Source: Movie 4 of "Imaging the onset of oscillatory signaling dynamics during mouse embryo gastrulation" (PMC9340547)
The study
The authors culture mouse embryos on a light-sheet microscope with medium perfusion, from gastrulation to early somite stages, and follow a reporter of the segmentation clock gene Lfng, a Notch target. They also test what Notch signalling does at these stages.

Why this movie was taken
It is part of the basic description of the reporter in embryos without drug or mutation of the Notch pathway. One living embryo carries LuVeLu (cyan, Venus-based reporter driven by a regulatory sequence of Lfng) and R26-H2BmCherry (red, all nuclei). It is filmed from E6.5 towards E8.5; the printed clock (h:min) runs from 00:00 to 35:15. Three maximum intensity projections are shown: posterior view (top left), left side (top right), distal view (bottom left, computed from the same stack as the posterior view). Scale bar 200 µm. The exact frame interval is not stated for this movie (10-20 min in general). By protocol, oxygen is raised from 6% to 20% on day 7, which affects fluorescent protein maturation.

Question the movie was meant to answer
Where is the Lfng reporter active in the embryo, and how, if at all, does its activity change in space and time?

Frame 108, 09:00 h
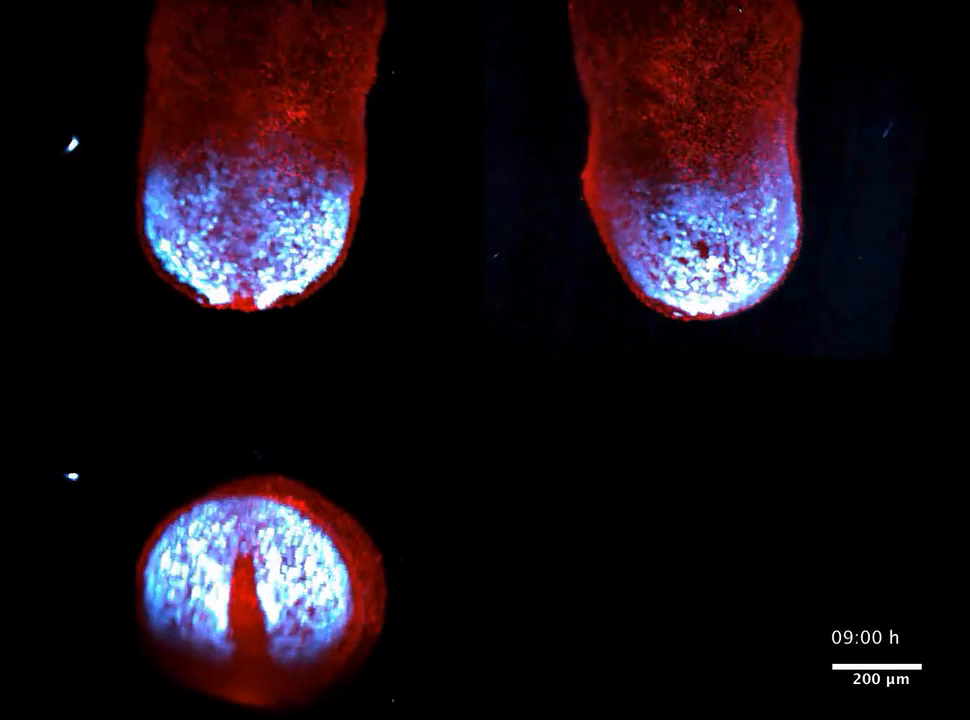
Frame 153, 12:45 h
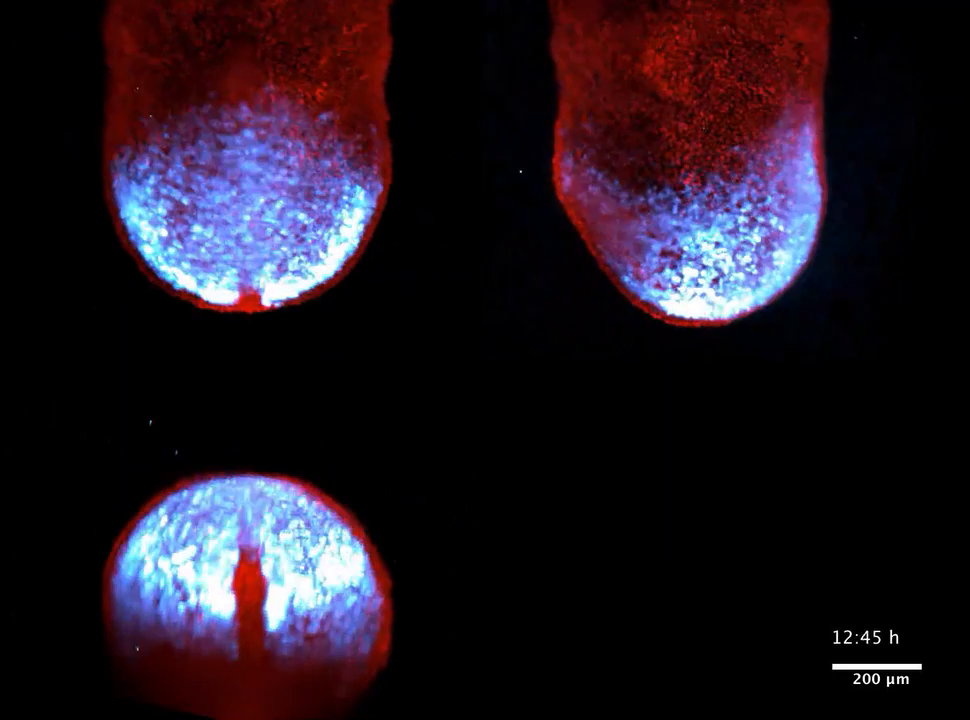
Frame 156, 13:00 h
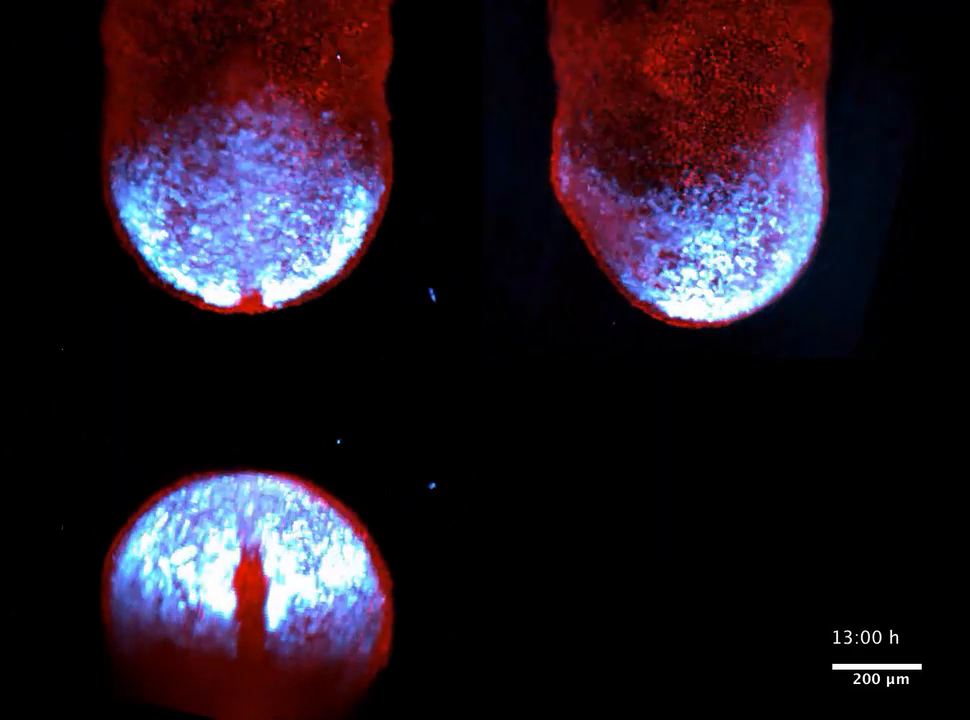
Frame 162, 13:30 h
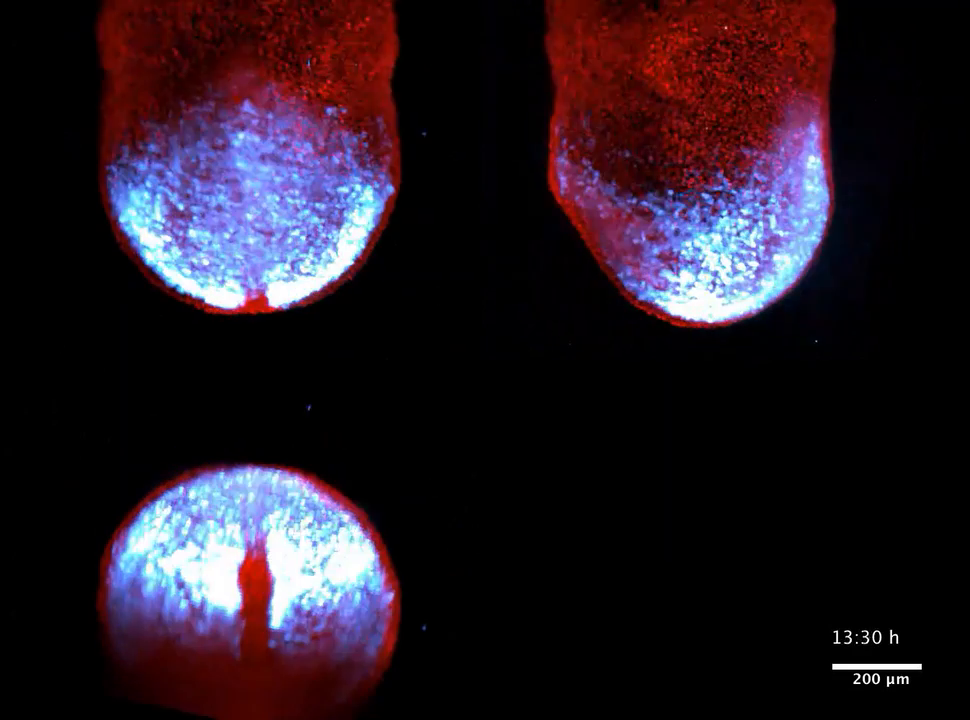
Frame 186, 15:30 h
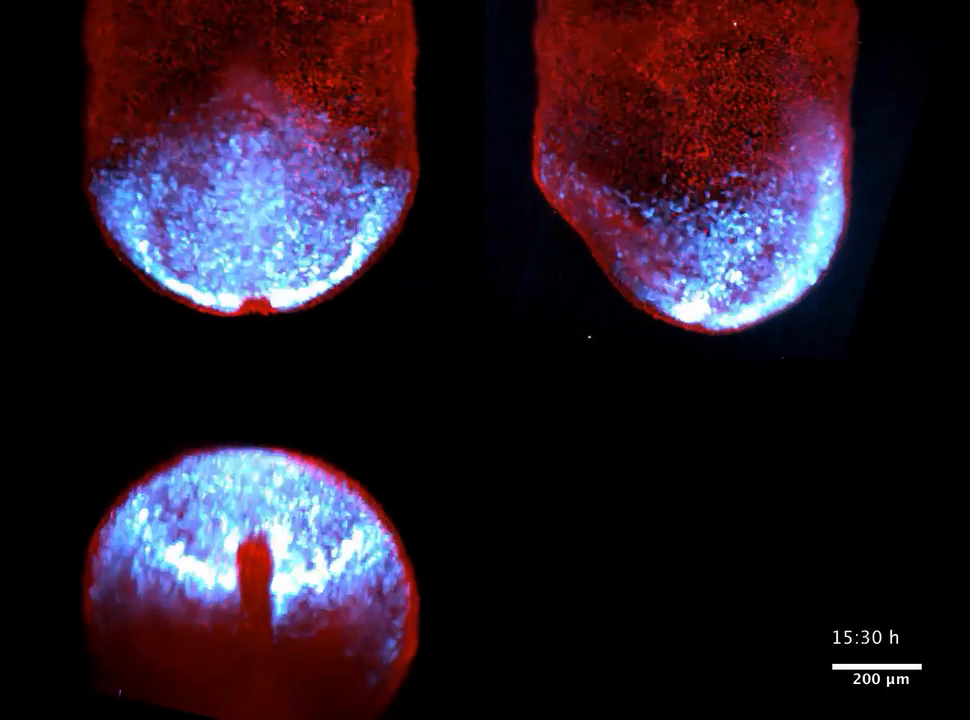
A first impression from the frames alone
The early tissue-wide Lfng pulse may itself be a slow first wave that gives way to oscillation. Seen: LuVeLu saturates nearly the whole territory near 07:00, then falls first at the posterior midline, later in the flanks, and last beside the axial strip (still bright at 11:00 to 12:00). A faint pause comes near 10:00, and faster cycles follow from 13:00 onward. This order of loss is the same posterior-to-anterior order as the later short-period waves. Inference: the pulse may not be a separate event but the first, much slower pass of the same dynamics, with the period shortening as the clock starts. Alternative: an early Notch- or Wnt-driven burst at ingression that is simply diluted as cells leave the streak. Known: LuVeLu uses unstable Venus, so falls are informative.

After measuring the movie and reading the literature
Early Lfng pulse fades midline-first before clock waves
In five of six mouse embryo movies measured, an early burst of a segmentation-clock reporter fades at the posterior midline before the flanks, but the evidence does not show that this burst is the clock's first slow beat.

Two tests this question needs could not be run: following single cells, and measuring raw intensity. What follows comes from coloured projections, and the cause of the pattern is untested.

Before the segmentation clock is visible, mouse mesoderm shows one large burst of Lfng reporter. The first reader saw that it ends in order, midline first, and proposed that it is the clock's own first, slow wave.

The order is real. In the main movie the midline falls to 75% of peak at 8.0 h, intermediate mesoderm at 8.5 h and flanks at 10.0 h, while nuclear red in a reporter-poor zone is steady. Both flanks lag the midline in five of five embryos other than the Hes7 mutant: three controls, one DAPT and one Rbpj mutant. Two details need correcting. The return after 12:15 is confounded by an oxygen switch at 12:30, and the pause near 10:00 is a bump of one or two images.

The interpretation is not supported. The paper reports the pulse in six of six Hes7 mutants in which oscillations were not observed; in the one I measured it also falls. Phase lag is small at the first wave, about 23 min, and then grows, whereas the pulse's fall lags by 45 min to 4.2 h. Early cycles appear while the flanks are still falling. The interval drops once, from 267 to about 145 min, and does not keep shortening.

Some measurements go the reader's way. Flanks peak later too, by 0.25 to 1.4 h in five of five, and only in three of five does the fall lag exceed the peak lag on both sides. In one control, pulse and waves lag similarly between midline and intermediate mesoderm. A slow wave is therefore not excluded, and I give it about 15%. Replacement of cells at the midline may also contribute; one rough front speed is faster than published cell movement.

The Hes7 mutant might have decided the matter. Its fall looks simultaneous with one assumed colour table but graded with another, and other mutant kymographs disagree among themselves. I draw no conclusion about spatial order from it.

I favour a broad pre-clock pulse that ends in graded order, with the clock starting on its tail. The paper already calls the pulse pre-clock and distinct in amplitude and duration, and plots the graded fall in several kymographs, including a knock-in reporter, although another falls almost together. Little beyond the numbers is new.

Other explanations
R1. Pulse = slow first pass of clock dynamics (reader; about 15%). For: same direction as later waves; flanks peak 0.25-1.4 h later in 5/5; first interval 267 min, later about 145; M10 Hes7-/- flat in table A. Against: Hes7 not needed for rise or fall; lag exceeds wave 1's; overlapping cycles; no progressive shortening. Not excluded without cell tracks.
R2. Replacement or dilution by reporter-low ingressing cells (about 20%, may add to R0). For: domain widens from 172 to 239 px between 5.8 and 11.5 h; tracks move outward (Fig. 5C). Against: rough front speed in M7 about 0.7-1.2 µm/min (scale bar read by eye, one embryo), against cell movement 0.1-0.3 µm/min in the paper's reference tracks. Tracking not run.
R3. Artefact of O2, clipping, projection (about 5% for the order). O2 explains the rise after 12:15, not the earlier order. Order survives four thresholds and two tables in 5/5. Geometry is not fully controlled because M10 changes with the table.
R4. Notch-driven burst: argued against by pulse and graded fall in M8 DAPT and M9 Rbpj-/- (1 movie each; paper n=7 and 5 for the pulse). Wnt, Fgf and other drivers untested.

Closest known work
PMC9340547 (source, opened) is nearest: same pulse, waves, Notch and Hes7 tests, and kymographs that plot the graded fall. It calls the pulse pre-clock and distinct. Left as new: only the numbers for the order of loss in six movies.
PMC11025740 (chick, opened at passages): hairy1 and hairy2 dynamic in gastrulation, clear oscillation as first somites form; in situ and half-embryo explants at these stages; no tissue-wide pulse with graded decay in passages read.
PMC5869006 (mouse ES-derived PSM, opened at passages): Hes7 rises in a focus and then oscillates with centre-to-edge waves; in vitro; no slow first pass in passages read.
PMC2739441, PMC2776510, PMC4803185: search results only, not opened.
Six searches of open titles and abstracts found no paper testing a slow first wave.

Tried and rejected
Clock onset at 13:00: confounded by the O2 switch. Progressive period shortening: 267, 144, 147 min is one step. 'Graded duration in all embryos': narrowed to 3/5 after measuring peak lags. 'Hes7-/- falls simultaneously': withdrawn, depends on the colour table. Rise order: only M4, M5 and M10 include the rise; flanks later in M4 (0.5-0.75 h, A), earlier in M5 (0.25-0.5 h, A), 0 to 0.84 h earlier in M10. Hidden cycle (267 min is near two 133-min periods): bumps at 10 h (M4), 3.1 h (M7), 3.9 h (M9), inconclusive after detrending a steep fall. Midline-to-flank wave lags unreliable (correlation 0.62 or less); midline-to-intermediate 0.25-0.56 h in controls, similar to the M5 pulse-fall lag of 0.5 h, which goes against a clear wave/pulse speed difference in that embryo.

